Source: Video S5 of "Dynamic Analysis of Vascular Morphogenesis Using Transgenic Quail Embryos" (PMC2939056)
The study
The authors made transgenic quail, Tg(tie1:H2B-eYFP), whose endothelial cells carry a fluorescent nuclear label, and filmed living embryos in whole-mount culture outside the egg to follow cells during early blood vessel formation.

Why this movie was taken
It is part of the description of the early vascular network, in otherwise unperturbed embryos. Green is taken to be H2B-eYFP, marking endothelial cell nuclei; cytoplasm and vessel walls are not marked by it. The faint blue and red signal is not explained in the caption. Single panel in the frames shown, although the caption has a stray "a)". The area shown moves with the tissue, so that tissue drift is discounted. The period is about 10 h, from stage HH9 (8 somites) to HH12 (15 somites), in 87 frames; the exact interval is not stated. The exact region, orientation and scale are not given; no scale bar is visible.

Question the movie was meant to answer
Once tissue motion is discounted, what do the labelled nuclei, and the pattern of occupied and empty areas, do over time, if anything?

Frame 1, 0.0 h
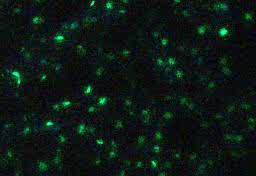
The endothelial cells of an early quail embryo are assembling their first vessels by vasculogenesis: in avian embryos, mesodermal precursors (angioblasts) switch on endothelial genes such as tie1, migrate, and join into cords that enclose avascular gaps and later open into tubes. The tie1 promoter here drives a histone-bound YFP, so each spot should be one endothelial nucleus, or a few close together; cell bodies, junctions and lumens are invisible, and empty areas may hold unlabelled mesoderm, matrix or just endothelial cytoplasm. Because the filmed area follows the tissue, the movie asks whether endothelial cells move relative to their surroundings, and whether the network's cords and gaps persist or are remodelled.

At about 8 somites, many cells already express the reporter, but their nuclei lie scattered, singly or in short rows and small clusters, with dark gaps between them. A continuous polygonal network is hard to trace, either because cords are still sparse or because nuclei mark them only at intervals. Nuclear brightness varies widely, probably from differing tie1 activity, reporter accumulation or depth. Some nuclei are elongated, perhaps stretched along a cord, and one bright curved profile may be adjacent nuclei or a deformed one. One frame cannot show migration, division or flow.

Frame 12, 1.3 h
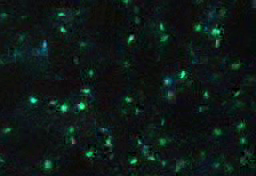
The endothelial cells are already moving relative to one another, beyond any drift they share with the tissue. In the lower-left group, one bright nucleus advances steadily toward its neighbours throughout the interval. A second first moves the same way, pauses, then turns back, so these two end closer together, while the leftmost nucleus moves away after about 1 h. Opposed paths and a reversal suggest individual, wandering motility, probably angioblasts crawling through matrix and testing contacts. Local tissue deformation or imperfect tracking could contribute.

Not all neighbours rearrange as much: the bright pair at upper right keeps similar spacing. The curved profile at the left edge resolves into two spots by 0.2 h, favouring adjacent nuclei, although a division cannot be excluded.

Several dark areas remain sparsely occupied, but no continuous network has emerged. Fewer faint nuclei are visible now, but compression smoothing erases dim signal, so this does not show cell loss or falling tie1 activity.

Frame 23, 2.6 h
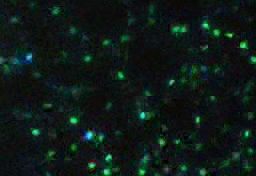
Endothelial cells are lining up in some places and parting in others, as expected of a network remodelled while it assembles. Near the upper-right edge, a tight trio of nuclei spreads out and its leading member advances toward a fourth, leaving five in a beaded arc; this is probably a nascent cord, though continuous cell contact is not visible. A second pair travels toward the arc and closes up, mainly after 2.3 h.

The dark area left of the arc persists while its border cells move: one on its left side drifts outward, and another below climbs toward it. The diagonal row along its lower right loosens after 2.1 h as a bright nucleus withdraws. The gap thus outlasts the positions of its border cells. They may crawl around avascular tissue more readily than across it, but independently wandering cells could also leave such a gap open for an hour or so.

In the lower-left group, one bright spot becomes two by 2.3 h, through division or the separation of overlapping nuclei.

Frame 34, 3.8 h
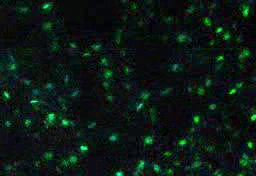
The endothelial cells are converging along the edges of avascular areas, and here neighbours move partly in concert. In the lower-left group, two bright nuclei both shift left; they keep roughly the same spacing until 3.4 h, then the rear one gains and the pair closes up. Above and to their right, one nucleus holds still until 3.4 h while another gradually approaches it; by 3.8 h they and two dimmer ones form a short row between dark areas, probably a cord in progress.

This row also shifts left in the last steps, while a nucleus right of centre barely moves. Such regional movement fits cells following one another, but also local tissue stretch that tracking did not remove; closing distances are the safer sign of active rearrangement. Part of the upper-right arc and the central gap persist.

The unexplained second signal weakens across the whole field by 2.7 h, so this drop probably comes from the recording rather than from the cells.

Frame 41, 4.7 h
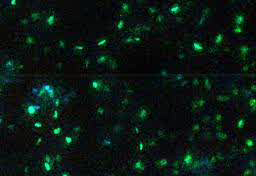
The endothelial cells keep exchanging neighbours, so closeness does not yet mean a stable junction. In the lower-left group, the pair that had closed up by 3.8 h parts again: one nucleus moves left early while the other heads downward, roughly doubling their separation, as a third advances from the lower right toward the second until about 4.2 h. By 4.7 h these nuclei and others flank a small, sparsely occupied space, perhaps a new avascular gap. The unexplained second signal brightens at its upper side after 4.2 h and cannot be assigned to tie1 activity.

The short central row stays compact until about 4.2 h, then spreads out, so calling it a cord in progress was premature, although connected cells can also stretch apart.

At upper right, one nucleus barely moves until 4.2 h, then shifts toward the arc, whose own members regroup. The large central gap widens, especially downward, as dim nuclei in its lower part disappear by 4.5 h. Movement around its border may contribute, but so may local spreading of the tissue, since nuclei left of the gap have been shifting left and those at upper right have been shifting right.

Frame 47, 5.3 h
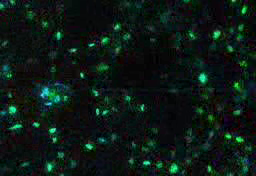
Endothelial cells are repositioning around a gap that itself persists. On its right side, one bright nucleus travels downward along the border, fastest until about 5.1 h, while its former neighbour nearly holds still. Such local contrast is hard to explain by tissue drift and favours active crawling.

The row along the gap's upper-left edge keeps its place. Within it, one narrow, bright nucleus is replaced by two similar nuclei at 5.2 h, lying on either side of its position and in line with the row by 5.3 h. This is probably a division, which would add cells to a nascent cord, although overlapping nuclei separating would look similar.

In the lower-left group, outer nuclei leave in opposite directions while one stays and a dimmer one climbs to join it. The small space there has lost its border, so calling it a possible new avascular gap was premature. The second signal above gathers into a compact patch, perhaps a cell aggregate, but its source is unknown.

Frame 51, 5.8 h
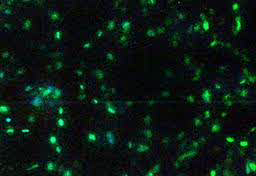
Endothelial cells are falling into file in the lower-left group. One nucleus crosses steadily rightward and downward toward the column below the unexplained second-signal patch. Another, visible at the patch's lower edge by 5.6 h, descends toward the column's upper member, slowing after 5.7 h. By 5.8 h four bright nuclei form a staggered column between dark areas. This may be a young cord, but earlier rows dispersed, so its persistence is the test.

Around the central gap, cells keep travelling along the border. One nucleus runs rightward along the upper edge, outpacing the row behind it, while the bright nucleus on the right continues downward more slowly than before. The gap survives, although a few dim nuclei now lie inside or across it, so exclusion is incomplete, or they occupy another depth.

In the patch, reporter-bearing nuclei and the second signal partly separate, suggesting different sources, and its compact form was short-lived.

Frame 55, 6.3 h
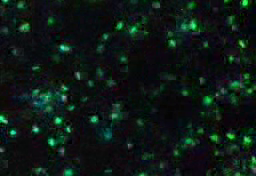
Endothelial cells are sliding past one another rather than holding file in the lower-left column. The narrow upper nucleus reaches its larger neighbour by 6.0 h, passes along its right side and lies below and to its right by 6.3 h, while the larger one barely moves. Overtaking at such close range is hard to attribute to tissue drift and suggests motile cells with loose, renewable contacts. Another nucleus climbs into the group from below after 5.9 h as lower members dim or shift, so the site stays occupied but the single file does not, weakening the young-cord reading.

Around the central gap, the upper-edge nucleus keeps running rightward, faster after 5.9 h, then angles downward. A bright upper-right nucleus and its dimmer companion shift toward it, mostly between 6.0 and 6.2 h, roughly halving the distance. Others nearby also shift leftward, so local tissue compression may contribute. The right-border nucleus only creeps downward, and the gap persists with a few dim nuclei inside.

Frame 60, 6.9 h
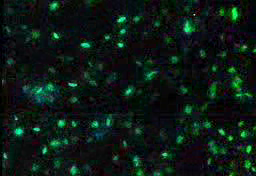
Endothelial cells are now populating the central gap, so my earlier reading of it as a stable avascular area needs softening: nearly empty at 6.2 h, it is about as densely occupied as its surroundings by 6.9 h. One nucleus, bright by 6.4 h, shifts leftward through the gap, and a second brightens at its lower left from 6.6 h. Neither clearly crosses the border first, so they may have risen into focus or accumulated reporter, rather than migrated in from the side.

At the upper-left edge, three nuclei fall into file: a close pair draws apart after 6.5 h while another climbs to it from below, arriving by 6.7 h. An elongated nucleus travels toward this file along its own long axis, then nearly stops after 6.7 h, as a crawling cell might on meeting neighbours.

On the right border, the bright nucleus moves mainly leftward, off the border and toward the gap, with some descent. Dimmer nuclei briefly link it to the row below, bridging two dark areas, before spreading sideways by 6.7 h. This is probably a transient cord or contact. Because nuclei left of the gap shift right as several on its right shift left, local tissue contraction could help to close the gap alongside active crawling.

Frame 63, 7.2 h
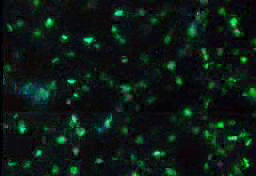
The endothelial cells are still trading neighbours, drawing together at one site while parting at another close by. In the lower-left group, one nucleus advances steadily rightward and closes on a companion that barely moves, while another approaches from the opposite side until 7.1 h. By 7.2 h they form a tight cluster, although the last arrival may instead be a small nucleus from just below. Just below, a larger nucleus and its small companion separate. Such opposed local paths favour crawling over tissue drift.

The upper-left file bends and loosens: its top member pulls away while the lower two stay close. The elongated nucleus remains nearly parked, as another closes on it from the left and a bright one descends toward that nucleus, fastest before 7.0 h.

Where the central gap was, one bright nucleus disappears by 7.0 h and the other persists but dims, yet dimmer nuclei keep the area about as populated as its surroundings. Histone-bound YFP is normally long-lived, so such rapid loss probably reflects a depth change or compression. In other tie1:H2B-eYFP embryos, cells also vanish within one interval by entering the blood from HH10 (PMC3667859), which cannot be excluded here. The right-border nucleus has almost stopped.

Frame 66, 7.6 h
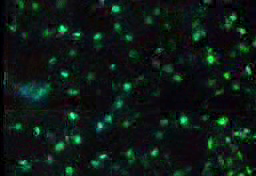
The endothelial cells are travelling in convoy along the upper-left edge of the former central gap, which stays occupied. Three bright nuclei move rightward toward the file there. The leading, elongated one sets off again before slowing after 7.4 h, while the rearmost keeps advancing and also descends, so the convoy shortens; the earlier parking was therefore only a pause. Below, two bright nuclei move leftward instead, one climbing and the other descending. Such opposed streams favour crawling along local tracks, perhaps matrix or neighbouring cells, although tissue shear could contribute.

Near the middle, a new oblique file of four nuclei forms. Its top member hardly moves, the next descends, and the narrow nucleus beside the second signal resolves into two by 7.3 h that draw apart along the file. This may be a division or overlapping nuclei separating; either way, the file could be a young cord.

The tight lower-left cluster opens again, mostly by 7.3 h, and the right-border nucleus resumes its descent after 7.4 h.

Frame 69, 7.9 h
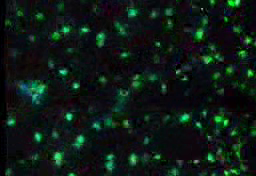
The endothelial cells are dismantling one alignment while others sharpen the edge of an avascular area. The oblique file near the middle loses coherence: its second member fades from 7.7 h and the top one loses its distinct spot by 7.9 h, while a neighbour arrives from the right, travelling leftward and down. The fading probably reflects depth or compression, but the young-cord reading now looks premature.

At lower right, a dark area clears and persists. A dim nucleus at its upper left moves steadily out leftward, and another descends along its right side, stalling after 7.8 h. This again suggests crawling around a gap, though the tissue inside is unlabelled. Above its right end, one broad nucleus resolves into two by 7.9 h, through division or separation of overlapping nuclei.

In the upper-left convoy, the leader parks after 7.7 h while followers close in. In the lower-left group, two nuclei separate; nearby, a pair travels rightward, its rear member drawing level. These differing local speeds favour individual motility over shared drift.

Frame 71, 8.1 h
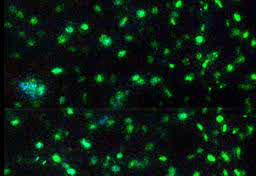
The endothelial cells are loosening close pairings at several sites, while the larger dark area at lower right keeps its border. Above the upper-left convoy's leading end, one elongated profile resolves into two nuclei by 8.0 h that keep drawing apart. The pair that emerged by 7.9 h above the dark area's right end also widens, mostly before 8.0 h, while the pair at the lower border opens only afterwards. Division could start the first two separations, but no mitotic figure is resolved, so overlapping motile cells are equally plausible.

Elsewhere cells converge. Right of the second-signal patch, a nucleus travels steadily down and left, dimming as it goes, toward another that climbs slightly, roughly halving their spacing. The dimming probably reflects a change of depth.

Many dim nuclei reappear by 8.1 h as compression eases, so their earlier absence was not cell loss. The lower-right area nevertheless stays nearly empty, strengthening its reading as an avascular gap.

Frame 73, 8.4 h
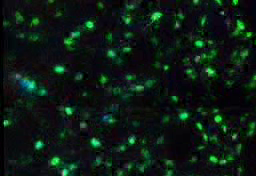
The endothelial cells are gathering at one site by moving toward each other. In the lower half, right of the small second-signal spot, one nucleus descends while another climbs from below, more than halving their spacing by 8.4 h. A bright nucleus from the lower-left group also moves toward them, mostly before 8.3 h, while its left-hand neighbour stays put. Opposed approaches beside a stationary cell favour active crawling, though earlier clusters dispersed, so this is not yet a stable contact.

Elsewhere pairs part. Near the middle, a close pair splits: one member shifts left, and the other descends as a right-hand neighbour nears it. At the convoy's leading end, one lobed profile gives way to two after 8.3 h, as its brighter part drops rapidly away from a dimmer one that stays behind.

The larger second-signal patch stretches obliquely, with a reporter-bearing nucleus at its lower end, perhaps an aggregate loosening.

The lower-right gap stays dark, and the nuclei on its upper and right borders barely move, so here cells and gap are, for now, both stable.

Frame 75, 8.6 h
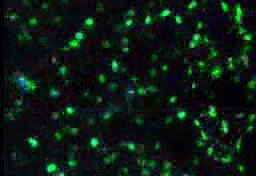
The endothelial cells are arranging themselves into curved files, although the contacts behind them cannot be seen. Along the top, one broad nucleus stretches obliquely by 8.5 h and resolves into two that keep separating. With a neighbour on either side, they form an arc of four above a sparse area. Division or the parting of overlapping cells could produce this; either would extend a cord if the cells stay connected.

At lower right, nuclei keep encircling a small space as they shift, and several are elongated along its edge. This probably marks a cord loop around an avascular gap, though dim signal remains inside. A round nucleus at its top moves up and left after 8.5 h, closing on a dimmer one, so membership is still fluid.

In the upper-left file, the middle nucleus advances first and the lowest follows later, as cells moving in succession might. The nucleus at the larger second-signal patch's lower end moves steadily away, supporting the loosening aggregate.

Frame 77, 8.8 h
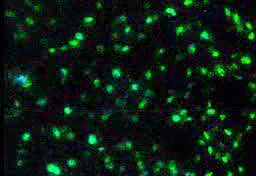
The endothelial cells are extending one file while its established members stay put. The three nuclei of the upper-left file barely move, and a dimmer one climbs steadily to its lower end, making a longer, curved row. This is probably a cord recruiting a migrating cell, though contact remains unseen.

At lower right, the ring around the small space persists. On its upper right side, an elongated nucleus gives way to two by 8.8 h, spaced along the ring, through division or separation of overlapping cells. Meanwhile, a small nucleus leaves the ring's upper-left edge for a larger one beside the dark gap, which stays empty. The loop thus outlasts some of its membership.

The top arc deepens as both end nuclei descend, the right one fastest before 8.7 h. Its members spread unevenly, so it is either a cord bending around the sparse area or cells dispersing. Just below, a close pair also parts.

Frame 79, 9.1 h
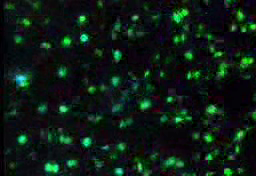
The endothelial cells are pulling apart the upper-left file, so my reading of it as a cord recruiting a cell was premature. Its close central pair separates in opposite directions throughout, roughly doubling its spacing, as the lowest member also moves outward. Opposed movement fits active crawling, though cells in a cord could stretch apart while still connected.

Other cells come together. At the top, one nucleus shifts toward a neighbour that descends after 9.0 h, leaving them side by side. Below, a close pair swings around and appears as one spot by 9.1 h, probably through overlap or one member changing depth.

At lower right, the ring's upper-right nucleus moves outward while its upper-left side barely shifts. The loop is widening or opening, but compression obscures its dim members. The neighbouring dark gap remains empty, outlasting these rearrangements.

At lower left, one broad nucleus resolves into two by 9.1 h, through division or separation of overlapping cells.

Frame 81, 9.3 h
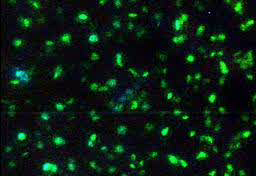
An endothelial cell is now crossing into the lower-right dark gap, so my reading of that gap as empty and outlasting its border cells needs softening. One bright nucleus leaves the cluster on the gap's upper border, lies just below it at 9.2 h, and by 9.3 h sits well inside, having moved steadily down and left. The two nuclei beside it on the border barely move, which favours active crawling over tissue drift. Unlike the earlier central-gap entries, this one can be followed from the border, although its depth is unknown. A dimmer nucleus also lies inside to its left, its origin less certain. The cell may be starting a bridge that would split the gap, but no cord spans it yet.

In the lower-left group, two nuclei draw apart throughout. The right-hand one resolves into two by 9.3 h, by division or separation of overlapping cells. At the upper-left file, one bright nucleus holds still until 9.2 h, then shifts rightward, loosening the file further.

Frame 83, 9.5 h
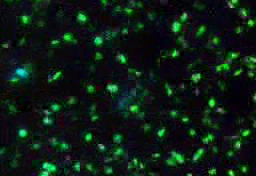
The endothelial cells are converging in the upper-right region as others drop out of their pairings. One round nucleus moves downward, then is lost from its place after 9.4 h as a lobed profile appears just below. It probably reached a dimmer companion that barely shifts, with the two cells abutting or overlapping; but two nuclei already lay side by side there at 9.3 h, so the lobed profile could be that earlier pair. Above, the left part of a broad nucleus appears to descend steadily, leaving a dim remnant. To the right, an elongated nucleus gives way to two side by side, through division or separating overlapping cells. Nuclei between these sites move little, favouring active crawling, though heavy compression makes identities here less certain.

The cell that entered the lower-right gap slows and shifts only slightly left, along with a dimmer nucleus beside it. Nothing yet supports the bridge I suggested, and part of this shift may be tissue deformation.

At the upper-left file, three nuclei instead move rightward nearly together while neighbours behind stay put, as connected cells, or locally stretched tissue, might.

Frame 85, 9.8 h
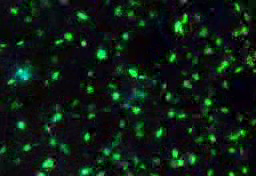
Endothelial cells are gathering at one site and parting just beside it. Above the middle, one bright nucleus descends quickly by 9.7 h onto a dimmer one that barely moves, then nearly stops; the two now share one larger profile, probably overlapping or abutting cells. To its right, an elongated nucleus travels steadily down and rightward to a small neighbour. Below them, a broad nucleus resolves into two by 9.7 h as the brighter part drops away, then slows, through division or separation of overlapping cells. The nucleus to its left hardly shifts, so these fast local moves favour crawling over tissue drift.

Farther left, a small nucleus leaves a cluster steadily rightward. The sparse area between these sites stays nearly empty.

Near the end of this period, then, nuclei still exchange neighbours around longer-lived sparse areas. A lasting cord network cannot be confirmed here, perhaps because nuclei alone do not show the cell contacts or lumens.

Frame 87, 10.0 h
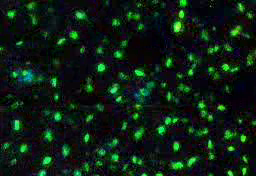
Endothelial cells are still making brief encounters and moving on. Above the middle, the bright nucleus that had reached a dimmer one descends past it, fastest before 9.9 h, leaving the dim nucleus near its old position; their shared profile was thus a passing overlap, not a lasting junction. To its right, the elongated nucleus keeps shifting rightward until it and its small neighbour form one profile. The sparse area above them remains nearly empty.

Right of the middle, a close pair moves down and leftward toward a nucleus that barely climbs, halving the gap and making a short curved file, possibly a nascent cord. Nearby, another nucleus climbs away from its cluster. Below the smaller second-signal patch, one nucleus resolves into two, through division or separating overlap.

Over these 10 h, then, nuclei rearrange relative to the tracked tissue. Some sparse areas outlast individual pairings, but none is strictly exclusive, and no stable cord network can be established from nuclei alone.

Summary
Avian vessels form by vasculogenesis: in other work, angioblasts switch on endothelial genes, migrate and join into cords around avascular tissue. Here tie1-driven H2B-eYFP shows only the endothelial nuclei of this process. They begin scattered at 0.0 h, and by 1.3 h they move along separate, sometimes opposed paths. From about 2 to 6.2 h nuclei shift around a sparse central gap, which widens by 4.5 h. They enter short files, but these usually loosen within an hour or two, and one nucleus overtakes another at 6.3 h. Between 6.2 and 6.9 h the central gap fills to the density of its surroundings, though part of it is sparse again from about 9.2 h. A second gap, at lower right, is clear from about 7.6 h until a nucleus crosses its border at 9.3 h. Labelled nuclei become about 45% more numerous, from roughly 95 at 0.0 h to 135–140 by 9.3 h on comparably sharp frames. The cells probably crawl and renew contacts continually, but cell bodies, contacts and lumens are unseen.

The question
The movie answers this partly. Shared drift of the whole field is negligible, and nuclei clearly rearrange within it: neighbours separate, converge and pass one another beside nearly stationary nuclei (1.3, 5.3, 6.3 and 8.4 h). This favours active motility. Tracking is not perfect regionally, however: quarters of the field shift coherently by up to a few nuclear widths within 2–3 h. Left and right sides spread apart as the central gap widens (2.4–4.5 h) and come together as it fills, so local tissue deformation or collective migration could help open and close it.

Empty areas outlast many cell pairings but are not permanent. The pattern of single nuclei is largely lost within an hour, while the coarser pattern of occupied and empty areas fades over about 3–4 h. Simulated nuclei wandering independently lose their pattern at about the same rates, and the largest gap at any moment is no bigger than chance scatter would leave. Only the core of the central gap, empty for about 4 h, lasts somewhat longer than most such simulations. Persistence alone therefore does not show that cells avoid these areas. Compression and depth changes make brightness, counts and some identities unreliable. A stable polygonal network, or its remodelling into tubes, is not shown.

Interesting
Nuclei become more numerous, and single nuclei repeatedly resolve into two (5.3, 8.6, 8.8 h). Division, new tie1 expression, immigration or easier detection could explain this. I am fairly sure of the increase in visible nuclei, but not of its cause. Three-dimensional imaging with a mitotic marker and lineage tracing would separate these.

Nuclei sometimes run along gap borders, even in opposed streams (7.6 h), yet one crosses inward at 9.3 h. Borders may offer matrix or neighbouring cells as tracks, but wandering could look similar, so my confidence in a real preference is low. Overtaking and turning back are also known from endothelial cells in mouse aortic sprouts (PMC6594931). Membrane labelling with fibronectin imaging, then matrix or VEGF perturbation, would test this.

The unexplained second signal forms a compact patch by 5.3 h and remains, reshaped and shifted, at 10.0 h while nearby nuclei leave. It could be a cell aggregate, another tissue or autofluorescence; my confidence is low. In other tie1:H2B-eYFP embryos, endothelial clusters shed cells into the blood from HH10 (PMC3667859), so some sudden losses here might be cells entering circulation. Spectral imaging, flow imaging and staining for endothelial and blood markers would test these ideas.

